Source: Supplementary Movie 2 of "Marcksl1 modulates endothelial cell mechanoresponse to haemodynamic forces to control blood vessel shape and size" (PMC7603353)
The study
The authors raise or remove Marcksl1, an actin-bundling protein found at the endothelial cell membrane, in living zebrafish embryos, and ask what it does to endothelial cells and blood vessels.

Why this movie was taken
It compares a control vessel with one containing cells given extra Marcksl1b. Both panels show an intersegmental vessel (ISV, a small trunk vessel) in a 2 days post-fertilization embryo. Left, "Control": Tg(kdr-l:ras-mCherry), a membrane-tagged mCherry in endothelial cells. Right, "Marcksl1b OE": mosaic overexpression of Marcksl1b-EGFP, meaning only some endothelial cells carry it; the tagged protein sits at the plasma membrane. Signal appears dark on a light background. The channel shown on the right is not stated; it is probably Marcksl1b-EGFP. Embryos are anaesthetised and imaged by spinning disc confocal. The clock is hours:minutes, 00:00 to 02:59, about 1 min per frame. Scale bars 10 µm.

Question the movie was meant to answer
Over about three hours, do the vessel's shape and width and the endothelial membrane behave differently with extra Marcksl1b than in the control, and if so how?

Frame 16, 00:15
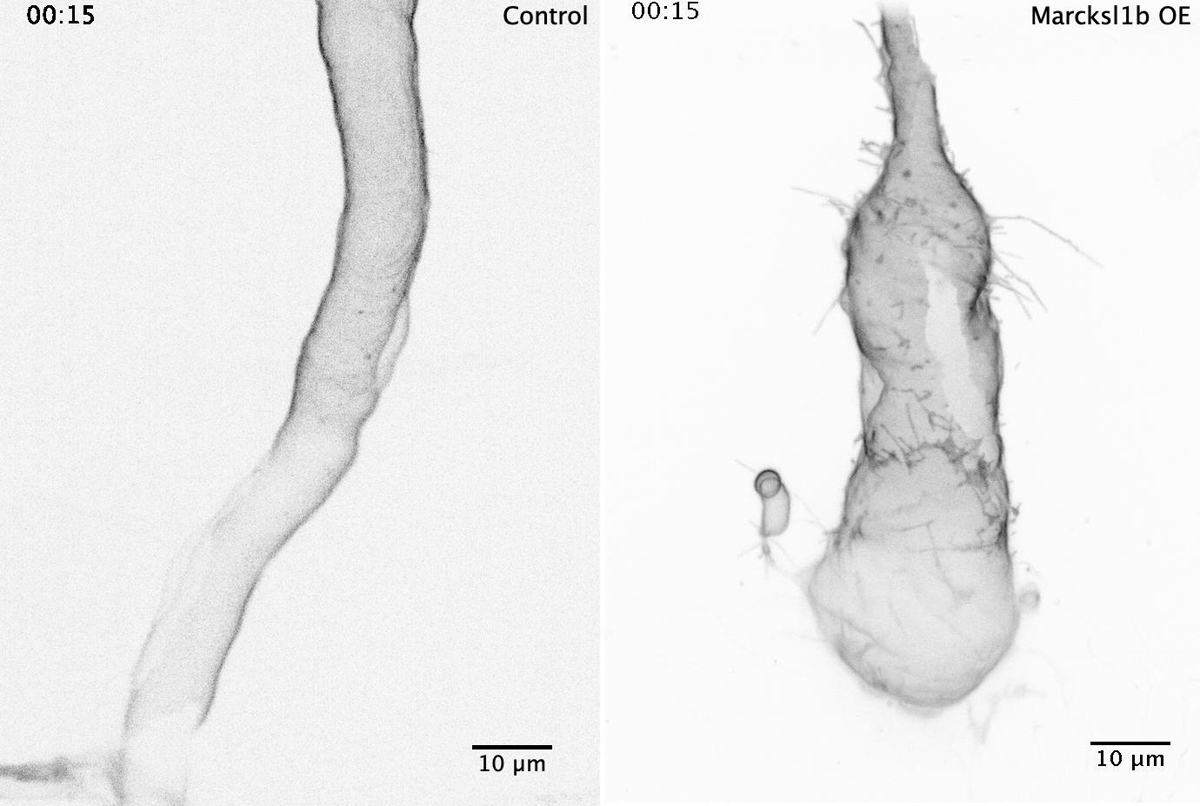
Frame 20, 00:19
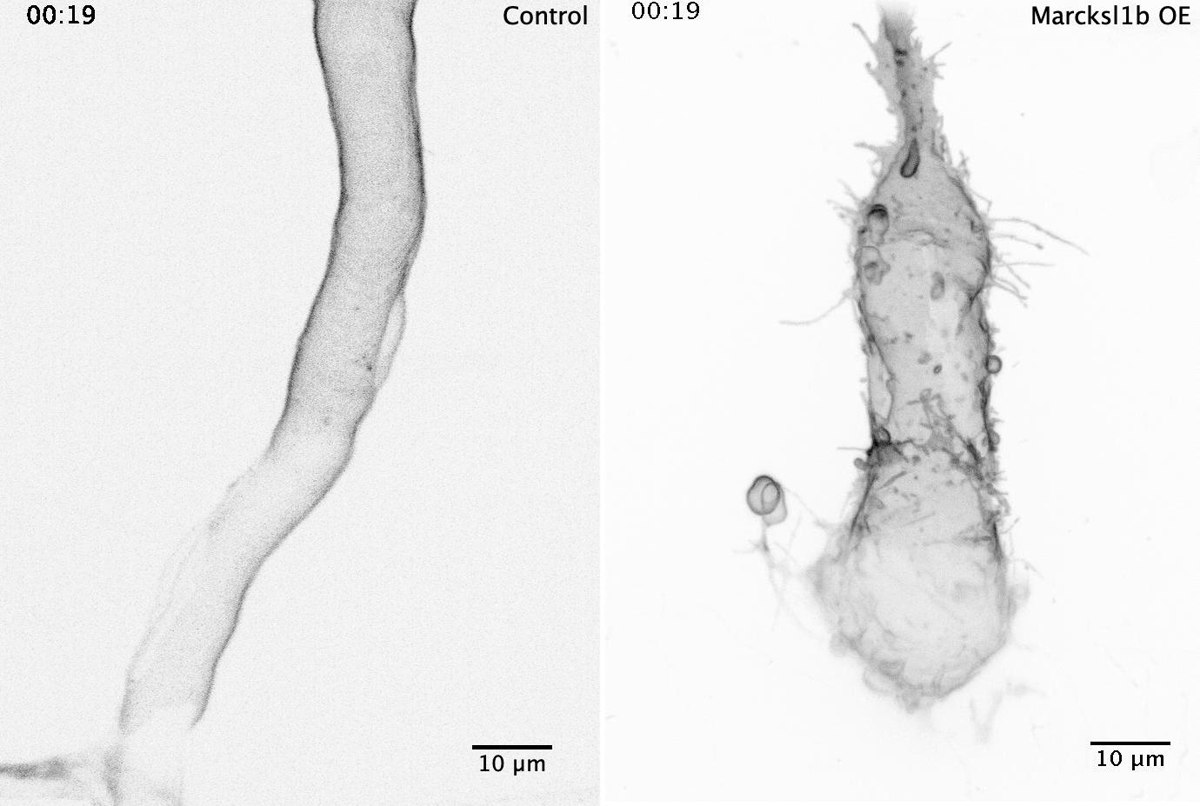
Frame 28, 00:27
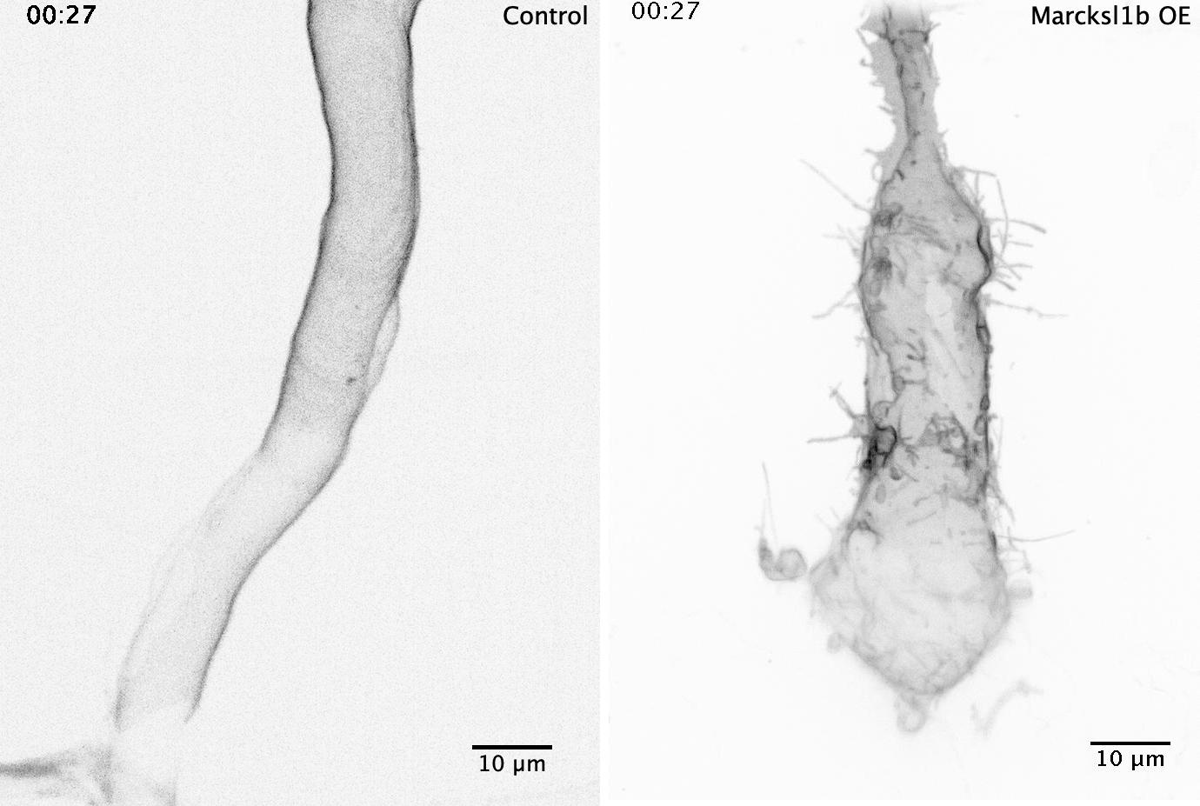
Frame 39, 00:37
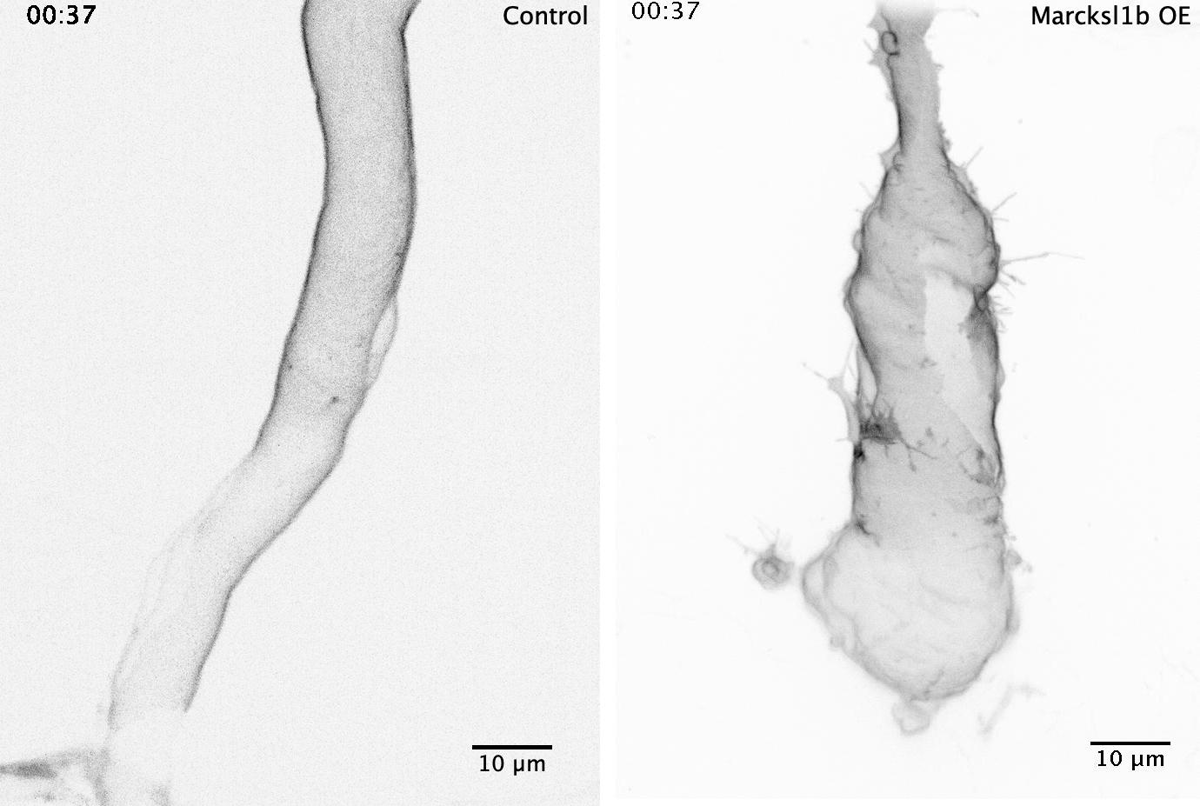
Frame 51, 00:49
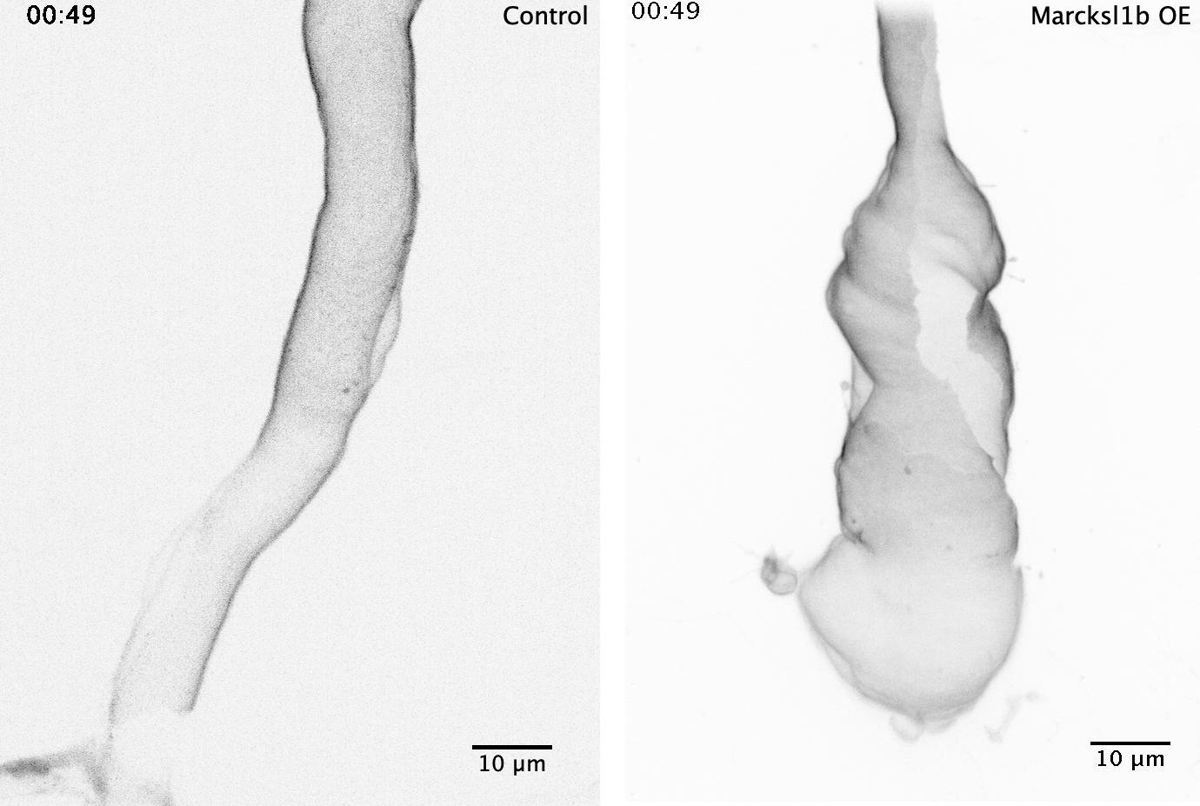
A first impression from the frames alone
Surface protrusions disappear when the wall swells and break out when it slackens. Seen: blebs and short filopodia largely vanish at 00:15, at 00:37 and over 00:43–00:50, as the wall widens and smooths. They return at 00:19, 00:55 and 01:21–01:26 as it narrows. The stalked structure, which lies off the wall, keeps long filopodia at 00:55–01:12 while the wall is bare. Inference: wall tension takes up slack membrane and opposes protrusion locally, so the OE phenotype may depend on lumen load as well as on actin bundling. A single snapshot could score the same vessel as heavily protrusive or almost bare. The coupling is not strict, because blebs also cycle at steady width.

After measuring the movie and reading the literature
Vessel wall smooths out as the vessel widens
In one zebrafish vessel made to carry extra Marcksl1b, fine surface projections flatten within about a minute when the vessel abruptly widens and partly return when it narrows, but only in the first half of the film, and the cause was not measured.

Nothing here measures pressure, flow or tension, and the nearest flow test in the paper goes against a simple rule, so the cause stays open. What is seen, in one vessel, is clear. For about ninety minutes this Marcksl1b-overexpressing vessel switches between hairy-narrow and smooth-wide. In the first 95 frames all 7 abrupt width changes were accompanied by an opposite change in fine wall texture, and all 10 abrupt texture changes by an opposite change in width. At 00:15 the middle widens 1.5 µm and texture falls by a fifth, then both reverse; at 00:36 texture falls by a quarter; by 00:48 the wall is nearly bare; it roughens at 00:51, smooths at 00:57 and bursts into blebs from about 01:20 as shoulder and base shrink. In the last 86 frames the link is gone: 1 of 3 width steps agree and the correlation of changes is +0.08. At the same width the wall is much hairier early than late, so width does not set protrusion.

Focus is not the reason. Long shoulder filopodia stay sharp in the very frames where short wall filopodia vanish, and the off-wall stalked body keeps long filopodia while the wall is bare. The control has no abrupt steps.

Membrane being drawn from short filopodia and folds into a distended wall fits the near-constant tag signal. But zero lag fits equally a cell that relaxes its cortex and dismantles its protrusions together. Blebs must be treated separately: they contain plasma, some emerge while the vessel is still wide, and they fall when flow is reduced (Fig. 7d). Contraction of a weak-cortex cell may explain the outbreak at 01:20 better (inference). Only 2 other vessels could be tested, both in Movie 10: one smooths slowly while widening, the other smooths while narrowing.

The paper plots this vessel's diameter and shows the states as stills in Fig. 4a, without relating them. The nearest work that I opened shows that intraluminal pressure stretches endothelial cells and suppresses leading-edge protrusion through TOCA proteins in wounded vessels. What remains new is the minute-scale, reversible loss of short filopodia along an intact side wall, in one vessel. Its practical message is that a snapshot of this vessel could be scored as heavily protrusive or almost bare. Stopping and restarting the heart while imaging filopodia, actin and a tension probe at seconds resolution would decide between the readings.

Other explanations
1. Cell state drives both (about 35%): a transient fall in cortical actomyosin tension or in Marcksl1 bundling (calcium/PKC control of MARCKS is established biochemistry, untested here) relaxes the wall and dismantles protrusions; recontraction narrows it and drives blebs. For: zero lag cannot give direction; hysteresis; the bleb outbreak at f82-88; fits the paper's weak-cortex model. Against: long filopodia on the same wall survive the first minute.
2. Passive flattening alone, without inhibition of regrowth (about 15%). For: abruptness. Against: the wall stays nearly bare from f59 to f82.
3. Slow trend (phototoxicity, bleaching, tag level): under 5% for the steps, which reverse; plausible for part of the early-late hysteresis.
4. Focus, exposure or segmentation: under 3%. Long filopodia stay sharp in smooth frames; hairiness merging into the outline would inflate width, biasing against the result. Bleb inclusion can still distort mid-width and area.

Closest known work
PMC9098626 (Nat Commun 2022; opened, passages): blood-flow-driven intraluminal pressure stretches endothelial cells, detaches TOCA1/CIP4 and Arp2/3 from the leading edge (immediately on loading; also with hypotonic swelling) and suppresses actin-based protrusion. Same: distension opposing endothelial protrusion, with membrane tension proposed. Different: wounded branches, leading-edge Arp2/3 and migration. Left as new: minute-scale loss and return of short filopodia/folds along the side wall of an intact vessel overexpressing an actin bundler.
PMC7603353 (source; opened): same vessel and diameter, no coupling; opposite flow dependence of blebs.
Openings only, not opened: PMC5575107 (neutrophil surface ridges as reservoir), PMC7156592 (Dictyostelium surface area), PMC9579038 (filopodia initiation requires release of membrane tension), PMC9944300 (pressure-driven endothelial inverse blebs/giant vacuoles).

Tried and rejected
Off-edge protrusion area: rejected because blebs moving between 'body' and 'protrusion' would create a false anticorrelation. Body area as the event trigger: only 6 of 10 early and 1 of 4 late agree, partly from outline jumps. Spearman correlation of frame-to-frame changes with shoulder, mid and area was near zero (0.00, -0.09, +0.02): most frames carry only noise and the signal sits in a few large steps. Lead or lag: none resolvable; the stated refutation (loss consistently before widening) was not seen. Two segmentations failed; f35 black frame gave NaNs. Movie 10 as a pressure test: smoothing began before 4x tricaine, and age and expression are confounded. Stalk area trace was contaminated, so the stalk was judged by eye.

